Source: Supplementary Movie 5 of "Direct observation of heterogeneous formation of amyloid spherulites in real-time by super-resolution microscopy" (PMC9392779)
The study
The authors use purified human insulin in acidic salt solution (no cells) to follow single protein aggregates on a poly-L-lysine-coated glass surface. In their method, REPLOM, about 1 in 10,000 insulin molecules carries Alexa Fluor 647. Each labelled molecule that binds gives a spot on a TIRF microscope, is located precisely, and then bleaches.

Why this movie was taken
It is a control for effects of the excitation light. The sample was held at 45 °C and imaged with a 2 min wait between frames, instead of the usual 20-40 s, so it received about 5 times less light. The movie shows analysis plots, not raw images. The panels are not titled; from the methods, top left is probably the located spots, top middle the minimum spanning tree linking them, and top right the estimated aggregate area (yellow). The meaning of the top-left colours is not given. Top axes are position, units not printed (probably nm). Bottom: 'Size in pixels' against frame number. No clock is printed.

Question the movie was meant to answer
Does the amount of excitation light affect how an insulin aggregate's size and shape change over time?

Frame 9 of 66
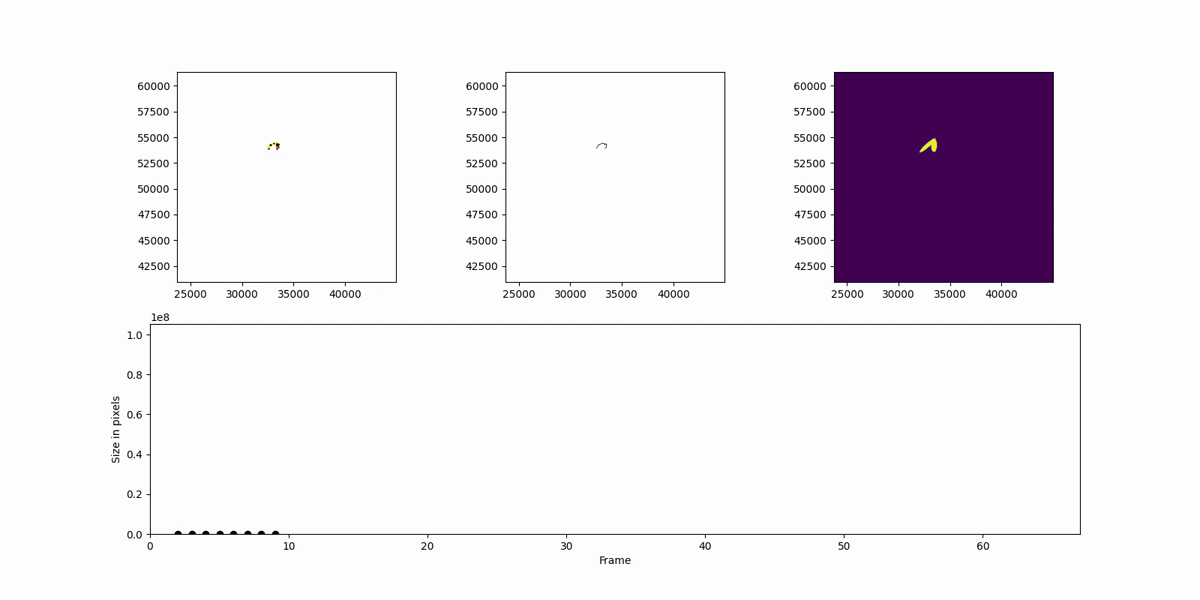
Insulin in warm acid has given up its native fold and assembled into an aggregate that is still very small. In other work, insulin in 20% acetic acid is monomeric and partly unfolds before it stacks into β-sheet-rich amyloid fibrils (PMC3221682), whose ends template further addition. New fibrils can also arise on or branch from existing ones, building spherulites that spread evenly or unevenly from a core. With about 1 in 10,000 molecules labelled, each located spot stands for thousands of unseen insulins, if both kinds bind alike. Because spots bleach after being located, new ones report recent binding.

No aggregate is outlined in frames 1-8. The first appears at frame 9, about 16-18 min into imaging, as a bent row of a handful of binding sites about 1 µm long, with an outline near 1.5 µm and 1.2 µm² (the early frames label size in nm²). The plotted zeros therefore mean nothing was yet outlined; the plot trails the outline by one frame. They are not a measured nucleation lag: in the group's later work with this method, solutions were pre-heated for hours to skip it (PMC12079458). The seed may have formed in solution and settled on the glass. Too few molecules are located to show branching or direction. The test is whether, under about five times less light, it grows, and with what curve and symmetry.

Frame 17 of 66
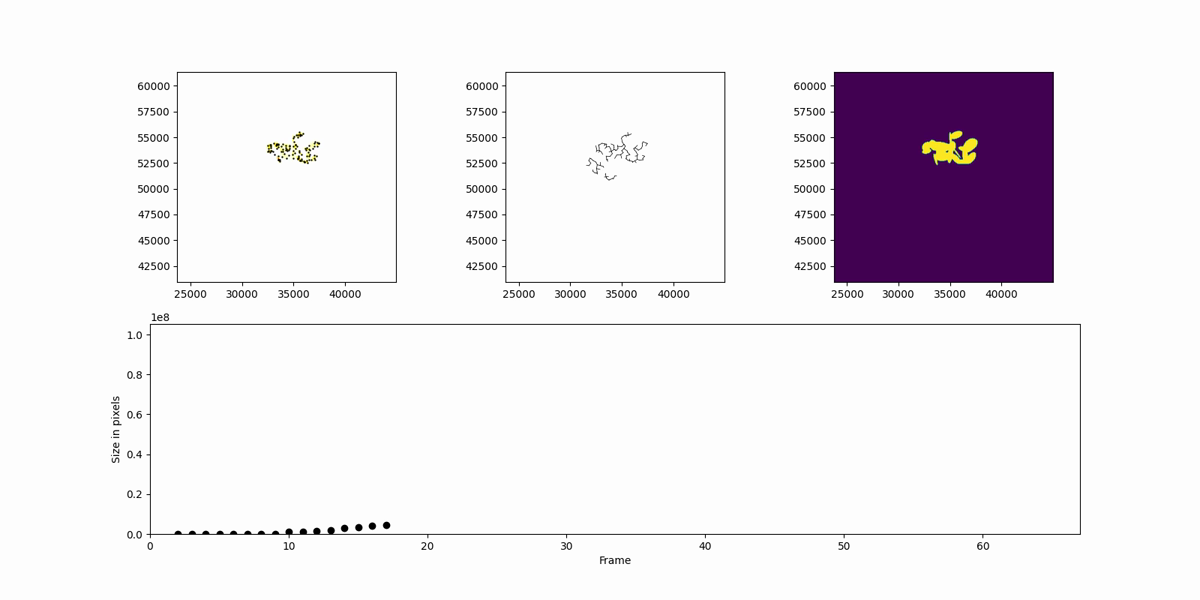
The insulin seed has begun sustained growth, probably because its early fibrils now offer enough ends, and perhaps side surfaces, to capture partly unfolded insulin from solution. Its outline grows from about 1.2 µm² at frame 9 to 4.5 µm² at frame 16, then doubles to about 9 µm² at frame 17, a step the plot has not yet reached because it trails by one frame. Binding first fills in around the original cluster, then from frame 13 the counted area spreads mainly to one side: the left edge stays almost fixed while the opposite edge advances roughly 4 µm in about 16 min.

The tree shows that this lopsidedness is partly a matter of counting. It already reaches the far right by frame 14, and by frame 15 it holds detached sites 2-3 µm below the seed and slightly beyond its left edge, none of them inside the outline. The doubling at frame 17 is thus mostly right-hand sites joining late, not a burst of binding. Fibrils branching unevenly from the seed, or separately nucleated neighbours, could both give such scattered sites. The individual lobes are not fibrils, because the fitted outline is redrawn each frame. Growth has started under reduced light, though this alone does not show that its rate is unaffected.

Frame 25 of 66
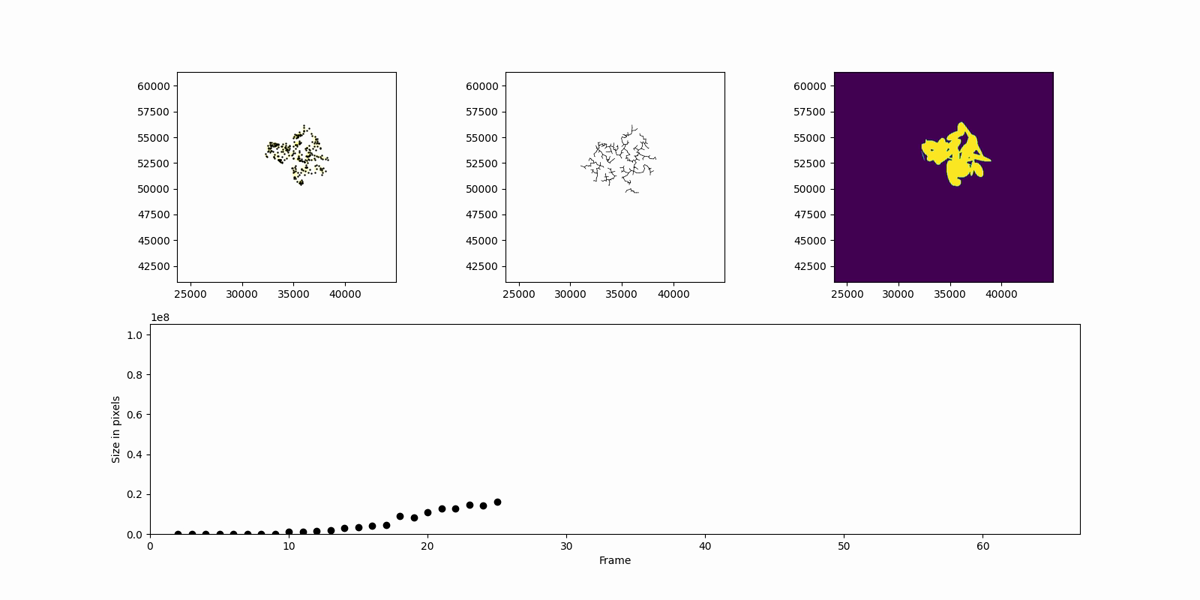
The insulin aggregate is now growing on several fronts. The narrow dimension of its outline extends from about 3 to 6 µm over roughly 16 min, while its long dimension gains only about 1 µm. Most of the new counted territory is a lobe on the lower right, populated from frame 19, with a smaller gain at the top. The left edge of the outline still barely moves, but the tree keeps binding sites to the lower left and about 1 µm beyond that edge, where they have been since frame 15 and remain uncounted. The one-sided spread I described was therefore at most a phase, and binding was wider than the outline shows. Fibrils branching from, or nucleated on, existing ones would open such new fronts, but separately seeded neighbours merging in are not excluded.

The outline area rises from about 9 to 19 µm². The near doubling plotted at frame 18 is the frame-17 joining of right-hand sites, appearing one frame late. Afterwards the climb averages about 1.2 µm² per frame, more than twice the pace before that step. More exposed ends would explain this, with no sustained slowing yet to suggest that free insulin is running out.

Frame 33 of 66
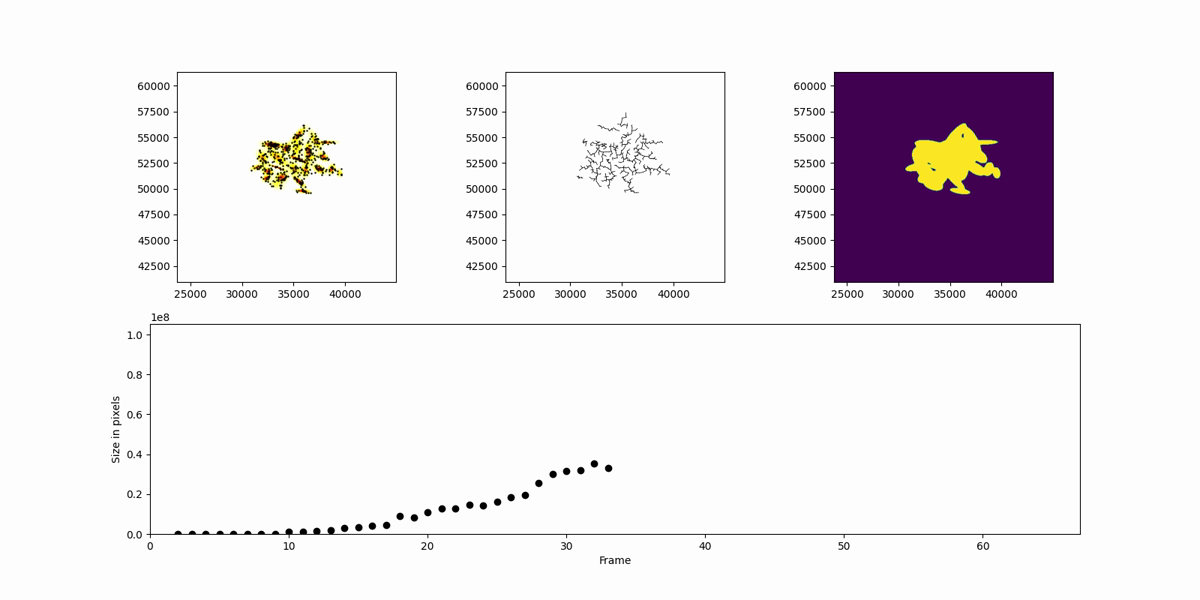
The insulin aggregate is both widening and filling in, as its fibrils keep capturing soluble insulin at the margin and probably between existing branches. Its left edge moves out by about 1.6 µm and its right edge by about 1 µm, while the top of the outline hardly moves and many gaps close. The outline is now more two-sided, but much of that is delayed counting: the lower-left flank joins at frames 27-28, although the tree had held sites there since frame 15.

Area rises from about 19 to 34 µm². The leap from 20 to 30 µm² in those two frames, plotted one frame later, is therefore mainly old sites being included, not a sudden burst of binding. The small drop at frame 32, plotted at frame 33, is outline flicker and does not show fibrils dissolving. Binding itself looks steadier, because the tree grows gradually throughout.

From frame 17 to 25 to 33, the square root of area rises by roughly similar amounts. That fits a rim advancing at nearly constant average speed, with more growing edge as it enlarges, but the late-counted steps make it a weak test. There is no clear depletion of free insulin.

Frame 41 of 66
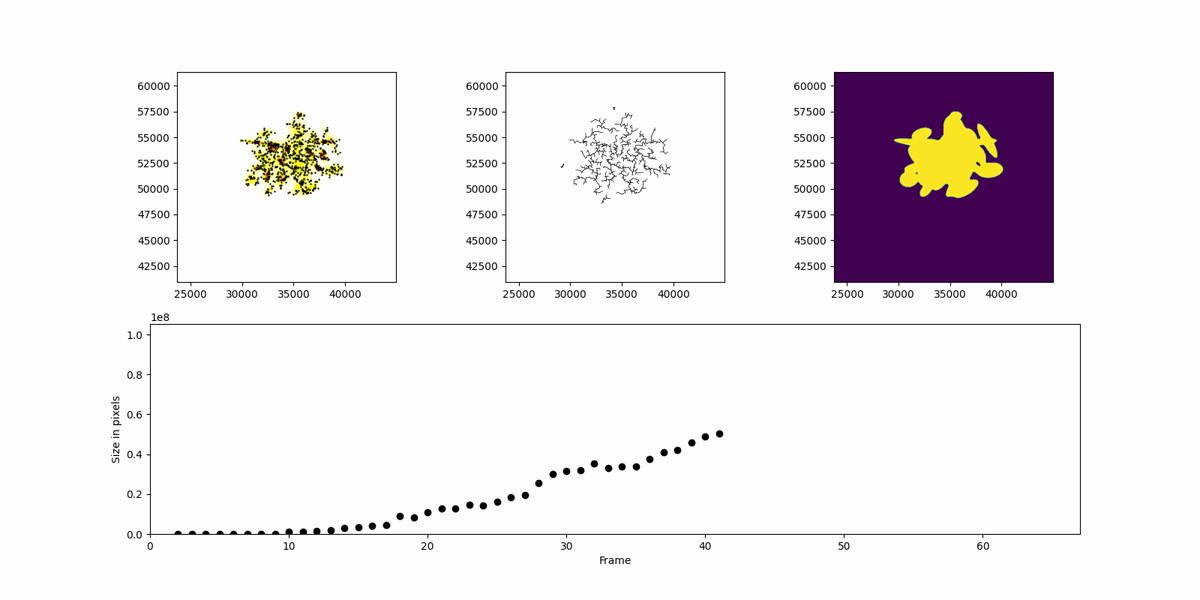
The insulin aggregate is still growing, and much of its new area comes from binding in the bays between existing arms, especially along the lower margin and upper left. The top tip and the left edge of the outline each advance about 1 µm, while the right edge barely moves. The top sites had already appeared in the tree by frames 31-32, so that advance began earlier than the outline shows. Fibrils branching sideways, or nucleating on older fibrils, would fill such bays and give a more compact, spherulite-like body. Proximity alone cannot show which, and the shifting lobes are refitted outlines.

Area stays near 34 µm² to frame 34, then climbs to about 51 µm². The pause is in the outline and not in the binding: the tree keeps adding sites straight through it, and the outline catches up afterwards. It therefore gives no sign that insulin is depleted or that fibril ends have stopped. Averaged over the interval, area grows by about 2 µm² per frame, close to the previous pace. A small detached piece beyond the left edge persists from frame 34, perhaps an outlying fibril or a separate seed.

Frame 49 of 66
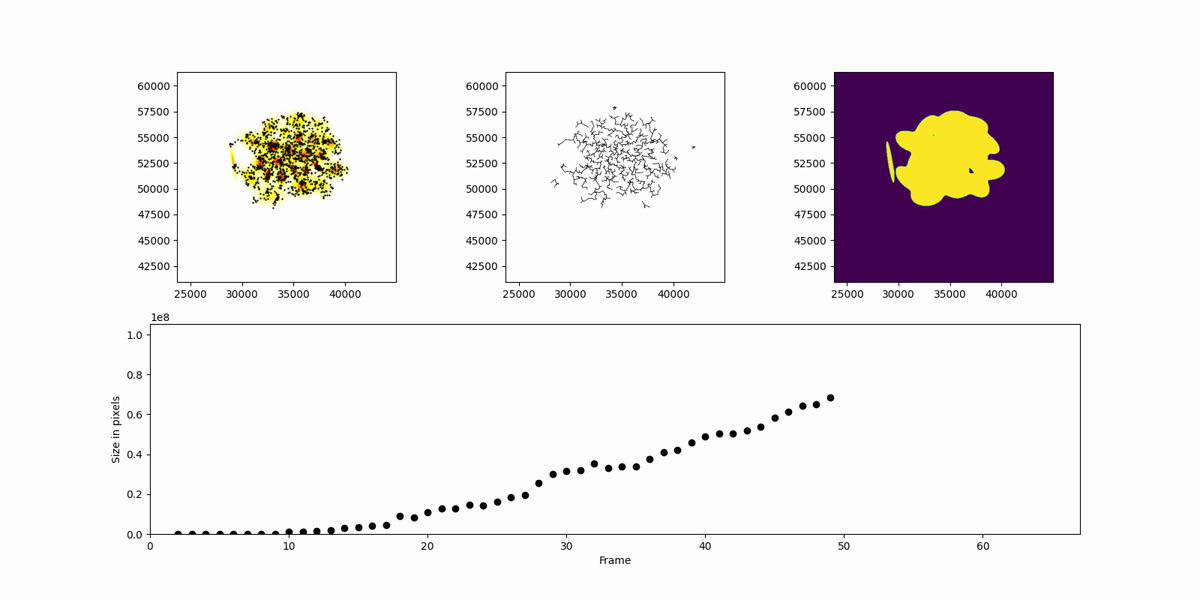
The insulin aggregate is maturing into a compact, nearly round body, as new binding fills the bays between its arms while the outer limits barely move. The upper flanks and lower margin fill in, and only the lower-left edge advances, by about 1 µm. It now spans roughly 10.5 by 9 µm, so its early lopsidedness has largely evened out. This fits branching or nucleation on existing fibrils in many directions, although the projected outline cannot show fibril orientation. The sliver beyond the left edge is probably the earlier outlying sites now being counted, not a single long fibril.

Area rises from about 51 to 71 µm², slowly to frame 43 and then faster, averaging about 2.6 µm² per frame. That is slightly more than before, so nothing suggests that insulin is running short. Since frame 25, a straight line in area and a straight line in its square root fit about equally well, so the curve cannot settle whether a rim is advancing steadily. The shape is more telling: in this interval most gain is bay filling, not a uniformly advancing rim. Located sites also rise faster than area, so the body is becoming more densely populated as it spreads. There is no plateau under the reduced light.

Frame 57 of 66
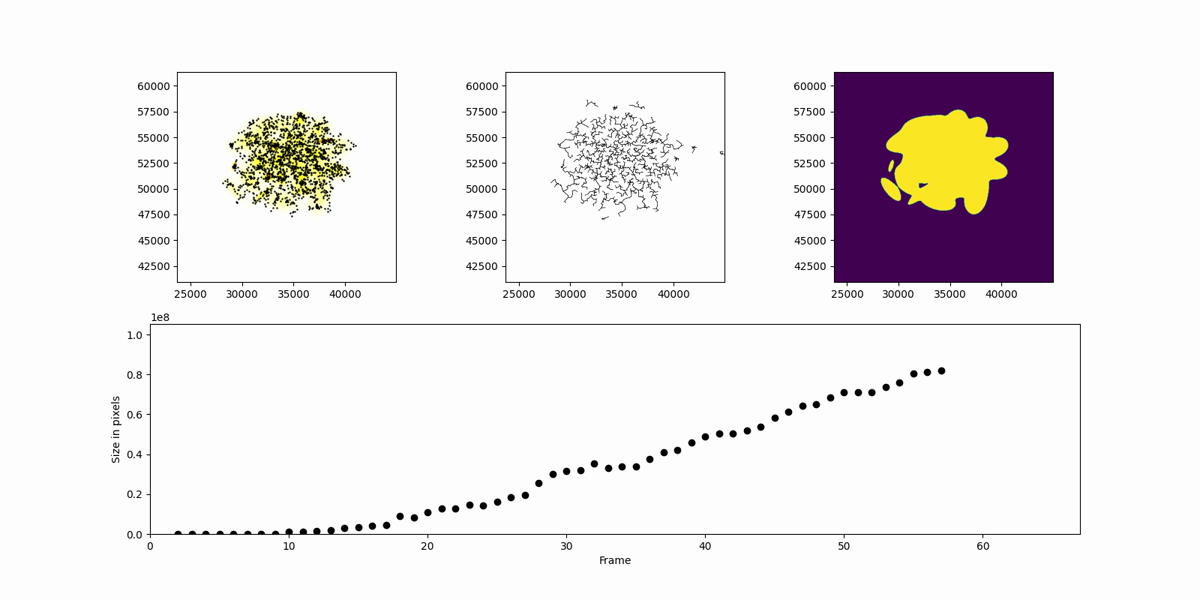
Insulin is still adding to the aggregate, now mainly along its left and lower margins. Spots populate the empty patch inside the left edge from about frame 52, and the lower-right margin gains roughly 1 µm, while the top stays nearly fixed. The thin left sliver breaks up and is redrawn as this patch fills, supporting my view that it was no single fibril. Fibrils branching or nucleating into open bays would produce this compact but still slightly uneven body. Beyond the right side, a couple of tight knots of repeated sites, present from frames 49 and 53, could be small separate seeds or insulin stuck to the poly-L-lysine.

Area rises from about 71 to 86 µm², with a stall at frames 49-51, a climb to frame 54, a near-stall to 56 and another rise at 57. The average, near 1.8 µm² per frame, is below the previous interval. This is unlikely to be depletion, because located sites go on accumulating through the stall and at least as fast over the interval as before. New insulin is more often landing within or over territory already counted, so area understates capture. TIRF would also miss growth away from the glass.

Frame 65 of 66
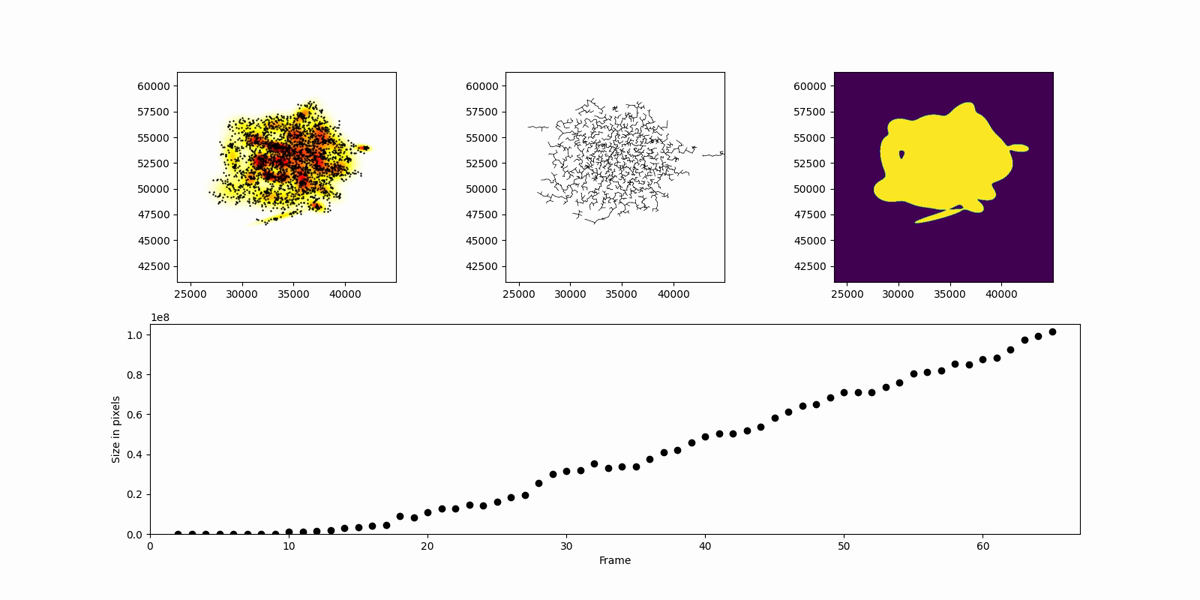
Insulin is still being captured around most of the aggregate's rim and within it, so soluble insulin has clearly not run out. The lower-left edge gains about 1 µm and the left bays largely fill. Area rises from about 86 to 105 µm², slowly to frame 60 and faster to 65. The late spurt is partly delayed counting, because the tree already showed the sites behind the top bump and some of those on the right at frame 57. The thin spikes on the right and below are fitted around a few sites and change direction between frames, so they are not resolved fibrils.

From frame 25, area has grown roughly linearly, near 2.1 µm² per frame. Located sites have grown faster than that: their density within the outline has risen by well over half, even though overlapping spots hide some. Insulin capture has therefore been speeding up, not holding level or fading, as expected if fibrils keep gaining ends or binding surfaces through branching. This argues against a simple shortage of diffusing insulin as the reason area does not accelerate; overlap in projection and infilling explain it better. Lopsided early spread and later rounding occurred under about five times less light, so strong excitation is not required. Whether the rate matches needs the usual-light data.

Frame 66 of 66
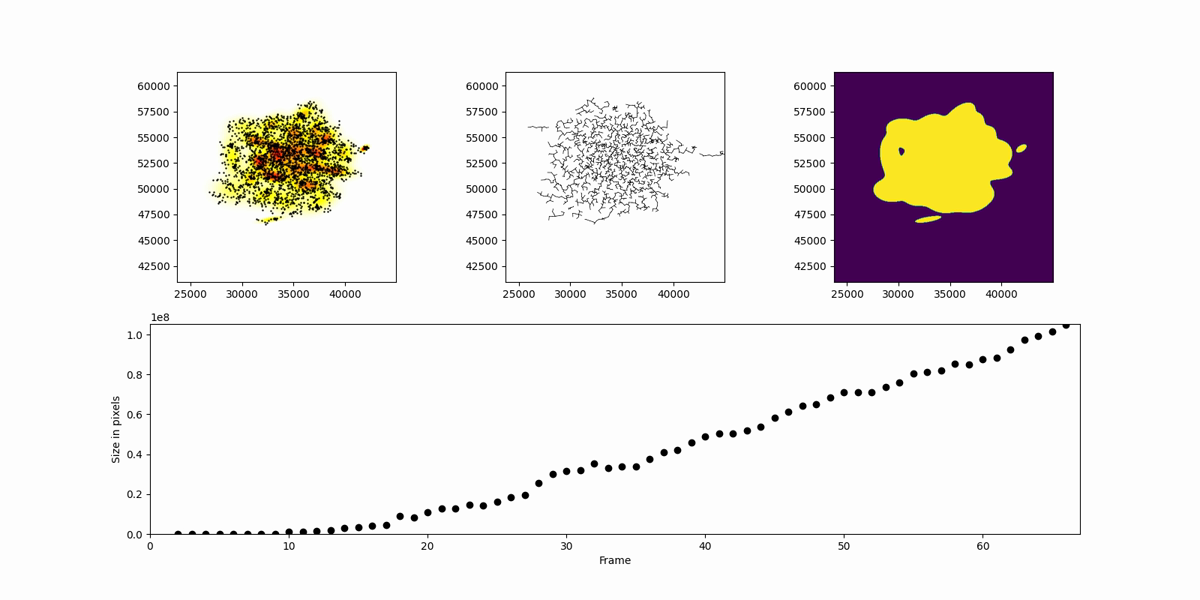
The insulin aggregate shows no measurable change in area between the last two frames, about 130 min into imaging, though a few more binding sites are located. The final outline covers about 105 µm², the same as at frame 65. The last plotted rise, to about 1.05e8, belongs to the frame-65 outline because the plot trails by one frame. One flat step says little about rate, since such pauses are ordinary outline noise, so recording stops with growth recently active and no established plateau.

The outline closes its lower-right notch and becomes more lobed along the right flank, with gains and losses nearly cancelling, while the tree barely changes. This is mostly redrawing. Both thin spikes now break off as small islands around a few sites, supporting my view that they were not resolved fibrils. They may be outlying fibrils or separate seeds.

The body measures about 13 by 10.5 µm. Under reduced light, a seed about 1 µm long spread unevenly, then filled into a rounded but still uneven body that gained binding sites faster than area. That fits continued fibril branching or nucleation on existing fibrils. One aggregate cannot show that light has no effect: that needs growth rates and shapes compared across many aggregates at the usual exposure.

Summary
In warm acid, insulin partly unfolds and, in other work, assembles into β-sheet-rich amyloid fibrils whose ends and sides recruit more insulin. Sparse labelled molecules report where binding occurs. At 2 min per frame, no aggregate was outlined until frame 9 (about 16-18 min), when a bent row of sites about 1 µm long appeared. Counted area then spread mainly to one side until frame 17 (about 34 min), although by frame 15 the tree already held sites below and to the left. New flanks were counted by frame 25 (about 50 min) and a large lower-left flank at frames 27-28. By frames 41-49 (about 80-100 min) binding was filling the bays between arms, giving a compact body. Area reached roughly 105 µm² (about 13 by 10.5 µm) by frames 65-66 (about 130 min) with no plateau. Binding sites accumulated faster than area, so soluble insulin had not run out. Branching or nucleation on existing fibrils would explain this, but merging of nearby seeds is not excluded, and individual fibrils are not resolved.

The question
The movie answers this partly. Under about five times less light, insulin still formed a small seed (frame 9), spread unevenly (10-17), opened many sides (19-28) and became a rounder but uneven body (49-66). Area rose almost linearly from frame 25 to 65, near 1 µm² per minute. Strong excitation is therefore not required for sustained or initially uneven growth. The empty frames 1-8 are not a measured lag, because nothing was outlined and samples in this method are usually pre-heated to skip the lag (PMC12079458). No usual-light aggregate appears here, so the movie cannot show whether light alters rate or final shape. Companion REPLOM movies show both a rounded aggregate and one with a long arm, so aggregates differ widely from one another and a single one is a weak test. A clear answer needs growth curves and symmetry from many aggregates at each exposure, matched by elapsed time rather than frame number.

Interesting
1. Area grows nearly linearly after frame 25, yet located sites accumulate ever faster, so their density in the outline rises by well over half. Capture seems to speed up while new insulin increasingly lands within or over older territory. The trend is fairly clear, though overlapping spots limit exact counts; its cause, perhaps branching inside the body, is uncertain. Count localizations directly, separate rim from interior, and image in three dimensions.

2. The original cluster ends up off-centre: the body extends about 8 µm to one side of it but 5-6 µm to the other, and also farther below than above. Rounding may hide a lasting growth bias, or another seed may have merged, as the detached early sites would allow. Confidence is moderate. Label early and late insulin with different dyes, and image fibrils in three dimensions.

3. Area stalls at frames 31-34 and 49-51 and leaps at 17 and 27-28, while the tree grows steadily through them. The stalls and leaps therefore come mainly from when sites are included in the outline, not from fibrils pausing or bursting. Confidence is fairly high. Denser labelling and an independent amyloid dye would confirm it.

